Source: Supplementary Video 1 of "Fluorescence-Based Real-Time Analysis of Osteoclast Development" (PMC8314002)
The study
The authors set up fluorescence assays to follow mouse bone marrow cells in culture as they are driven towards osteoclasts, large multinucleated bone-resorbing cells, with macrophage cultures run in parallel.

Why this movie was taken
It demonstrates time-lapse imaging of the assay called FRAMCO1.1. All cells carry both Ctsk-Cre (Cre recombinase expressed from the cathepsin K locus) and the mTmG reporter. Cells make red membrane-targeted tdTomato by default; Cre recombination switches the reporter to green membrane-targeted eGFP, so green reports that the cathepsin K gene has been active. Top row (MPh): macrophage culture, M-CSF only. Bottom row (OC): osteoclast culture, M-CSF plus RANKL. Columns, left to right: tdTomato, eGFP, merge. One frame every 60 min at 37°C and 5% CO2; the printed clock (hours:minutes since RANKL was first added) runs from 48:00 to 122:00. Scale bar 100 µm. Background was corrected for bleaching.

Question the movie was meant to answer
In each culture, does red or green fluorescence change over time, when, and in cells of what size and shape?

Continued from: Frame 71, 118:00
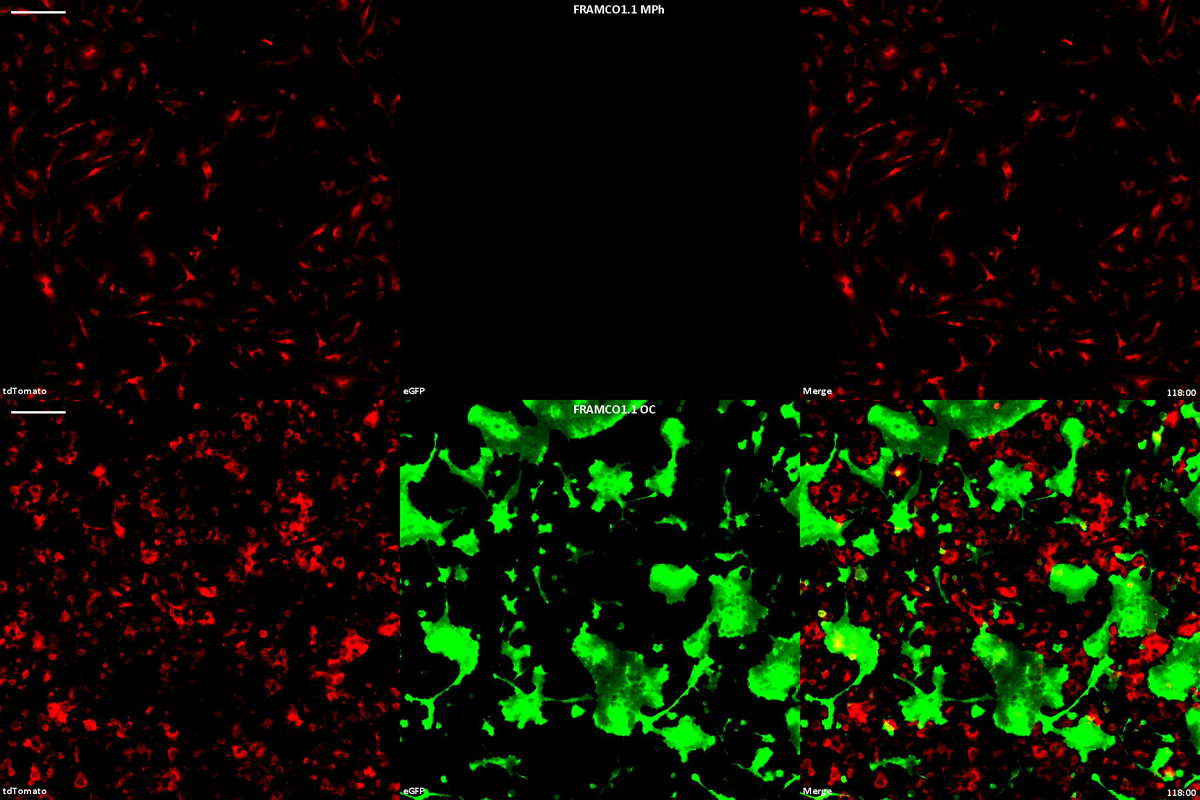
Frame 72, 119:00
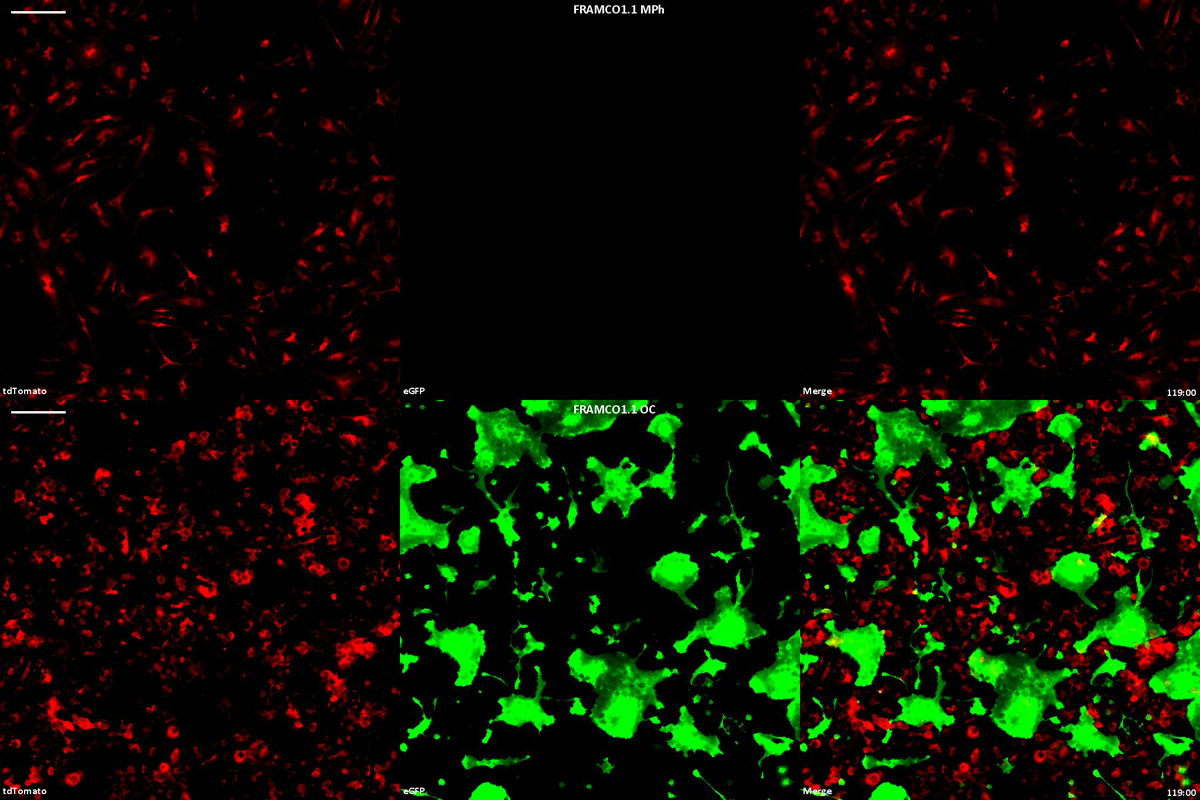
RANKL-treated osteoclasts are now retracting long processes and pulling their bodies in, and some cells exchange partners. The two lobes left on the right giant gather into one compact body with a short arm, which supports a real merger. The disc that detached from it survives and sends a tail back toward it, probably migrating or probing for contact, without visibly rejoining.

The lower lobe of the dumbbell-shaped cell now bridges broadly to the star-shaped osteoclast while its own neck thins to a thread, so the separation I described at 118 h was not final. In the upper left, the top-edge giant's left lobe becomes more even in eGFP, compatible with mixing or flattening, and a branched neighbour now appears to link it to the small star below.

The left-edge body loses its curved tail, weakening the stable connection I favoured. Macrophages still lack eGFP.

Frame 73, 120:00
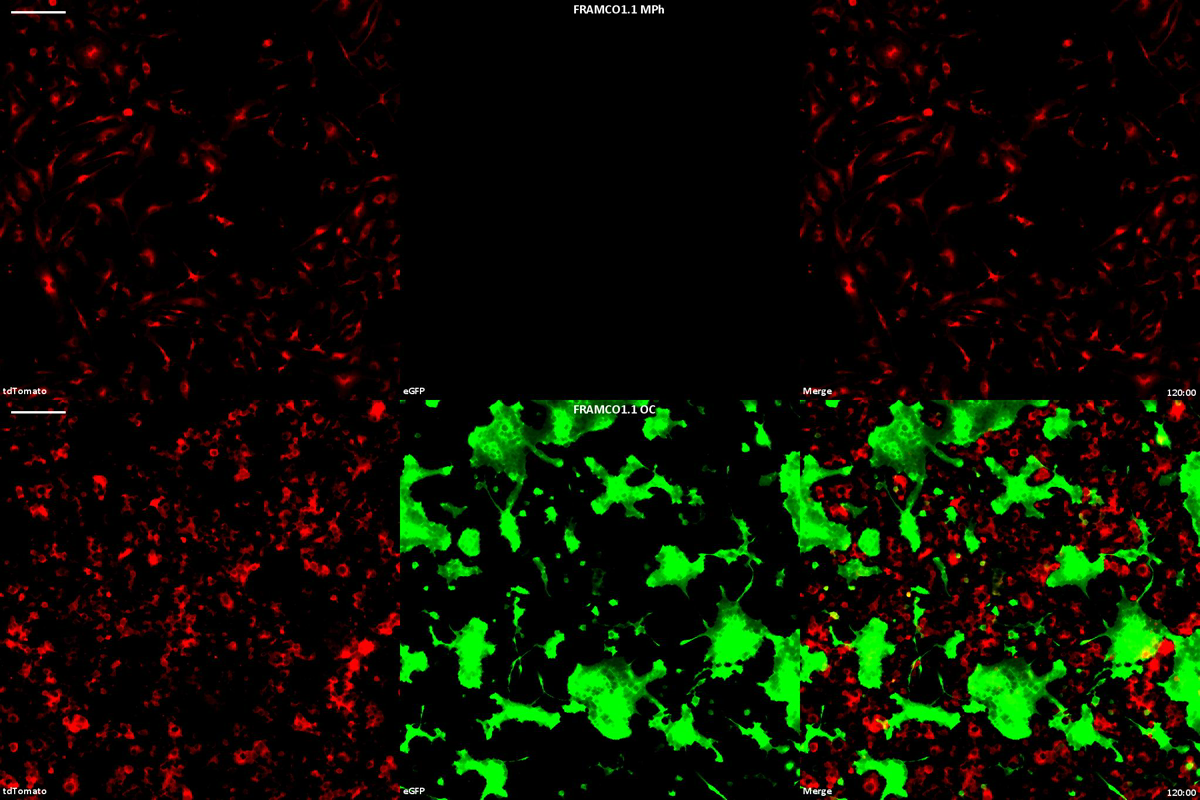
RANKL-treated osteoclasts are now regaining contacts, often through slender cells or processes lying between the large bodies. The disc that left the right giant loses its tail, becomes angular and reaches a thin, branched eGFP cell, which also sends a thread to the giant. This may be a bridging fusion partner, but touching processes would look the same.

The giant itself spreads and meets the body at the right edge again. A small eGFP cell that lay just below it now adjoins its lower rim, with a row of small dark gaps between them. Contact at several points could precede fusion, though retraction gaps or vacuoles are possible.

The lower-middle giant, long the dimmest, has drawn in by about a fifth since 117 h and looks much brighter, while its summed eGFP hardly changes. Contraction that thickens it explains this better than new eGFP or a bright partner.

The dumbbell's lower lobe becomes a long arm of the star-shaped osteoclast, while the upper lobe loses its thread. This looks like partner exchange, strengthening the join seen at 119 h. In the upper left, the link to the small star thickens. Many tdTomato-only cells remain, and macrophages still lack eGFP.

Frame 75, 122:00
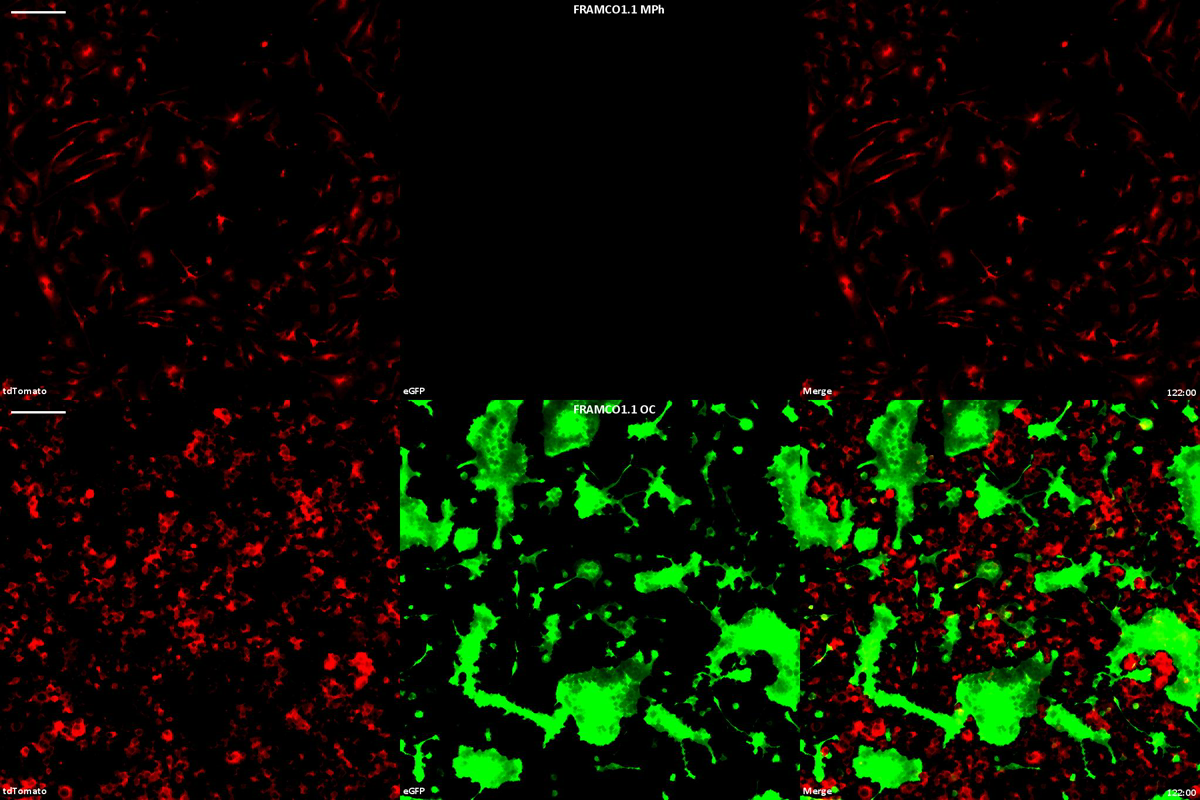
RANKL-treated osteoclasts end the movie still joining and parting. The right giant becomes broadly continuous with the right-edge body by 121 h and holds as an arch at 122 h, making fusion likely. It curves around tdTomato cells without visibly taking them in, and the small cell at its lower rim no longer adjoins it broadly, so that contact probably did not lead to fusion.

Left of the lower-middle giant, two elongated eGFP cells join end to end by 122 h into an L-shaped body over 300 µm long, whose tip meets the giant.

In the upper left, the small star becomes the giant's tapering tail, probably by fusion, while the top-edge lobe separates, so I read that fusion too firmly at 117 h. The star-shaped osteoclast also splits into two bodies linked by fine threads.

After 122 h, macrophages still lack detectable eGFP. Under RANKL, eGFP appeared first in small cells and later marked the giants, while many small cells kept only tdTomato, so RANKL probably drives switching before fusion, in only some cells.

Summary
M-CSF keeps the macrophage-lineage precursors alive. RANKL, as known from other work, induces cathepsin K and the fusion machinery. Cre from the cathepsin K locus permanently switches a cell from tdTomato to membrane eGFP, so eGFP records past activation, with a delay. At 48 h about two dozen small RANKL-treated cells already carry eGFP. Their number rises from about 51 h to nearly 60 at 58 h and more than 90 at 68 h, levels off near 110 to 125 between 80 and 96 h, then falls slightly as eGFP gathers into giants. Early fusion candidates form from 77 h. At 85 to 88 h a dim eGFP cell joins a brighter one and its membrane brightens, good evidence of mixing. By 97 h the lower-middle giant reaches about 230 µm, and three neighbours at the lower right become one body. Another clear merger runs from 101 to 104 h: a narrow neck, a broader junction, then one body with more even eGFP. From about 106 h giants spread, stretch, join and separate, and several of my fusion readings were later weakened. At 122 h large eGFP bodies lie among many small tdTomato-only cells. Macrophages become more numerous and elongated but show no eGFP.

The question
The movie answers this partly. The colour contrast is clear: under M-CSF alone, cells keep tdTomato and lack detectable eGFP from 48 to 122 h, while changing from sparse and mostly compact to many spindle-shaped cells; the tdTomato area rises from about 2 to 8% of the field. Under RANKL, eGFP is already present at 48 h in compact or angular cells about 10 to 20 µm across, increases from about 51 h, and covers from under 1% to over a quarter of the field. Until about 86 h it lies mostly in small cells; from about 110 h most of the eGFP area belongs to giants, often over 100 µm across. tdTomato does not fall in the RANKL culture: its area grows from about 9 to 17%, though the bleaching correction may exaggerate this, and it is carried by small cells. Double-labelled small cells are seen early, whereas tdTomato is faint or absent in most giants. The movie starts too late to show when switching begins. Without nuclei, fusion and multinucleation remain inferred, and only one field per culture is shown.

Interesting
First, giants seem to divide and exchange partners, as when a small cell joins the lower-middle giant at 105 h and leaves enlarged by 107 h, or a lobe leaves the right giant at 118 h and survives. This could be osteoclast fission, which has been filmed in living bone [PMC7938889], but touching cells might simply part. I am moderately sure. Faster imaging with nuclear and cytoplasmic labels would show whether separated bodies had shared contents.

Second, many small cells stay tdTomato-only beside giants that show little tdTomato. The persistence is clear; fusion selective for switched cells is only a guess, although selective partner choice has been proposed for human osteoclasts [PMC4048669]. In the authors' co-culture movie, where Cre and reporter start in different cells, no eGFP is detectable at 48 to 58 h, large eGFP bodies appear by about 83 h, and these often keep visible tdTomato. So early eGFP in small cells here fits each cell's own Cre, and tdTomato spread through a giant can be seen when it is there. Giant-cell Cre could still recombine incoming nuclei. Mixing switched cells with unswitched cells carrying a separate nuclear tag would test this, as would sorting the tdTomato-only cells and giving them fresh RANKL.

Third, dark round spots, most roughly 8 µm across, fill the central eGFP mesh of several giants, for example at 108 h, while margins look smoother. Their size suits nuclei, but vacuoles could look the same. DNA and lysosome dyes in confocal sections would tell.

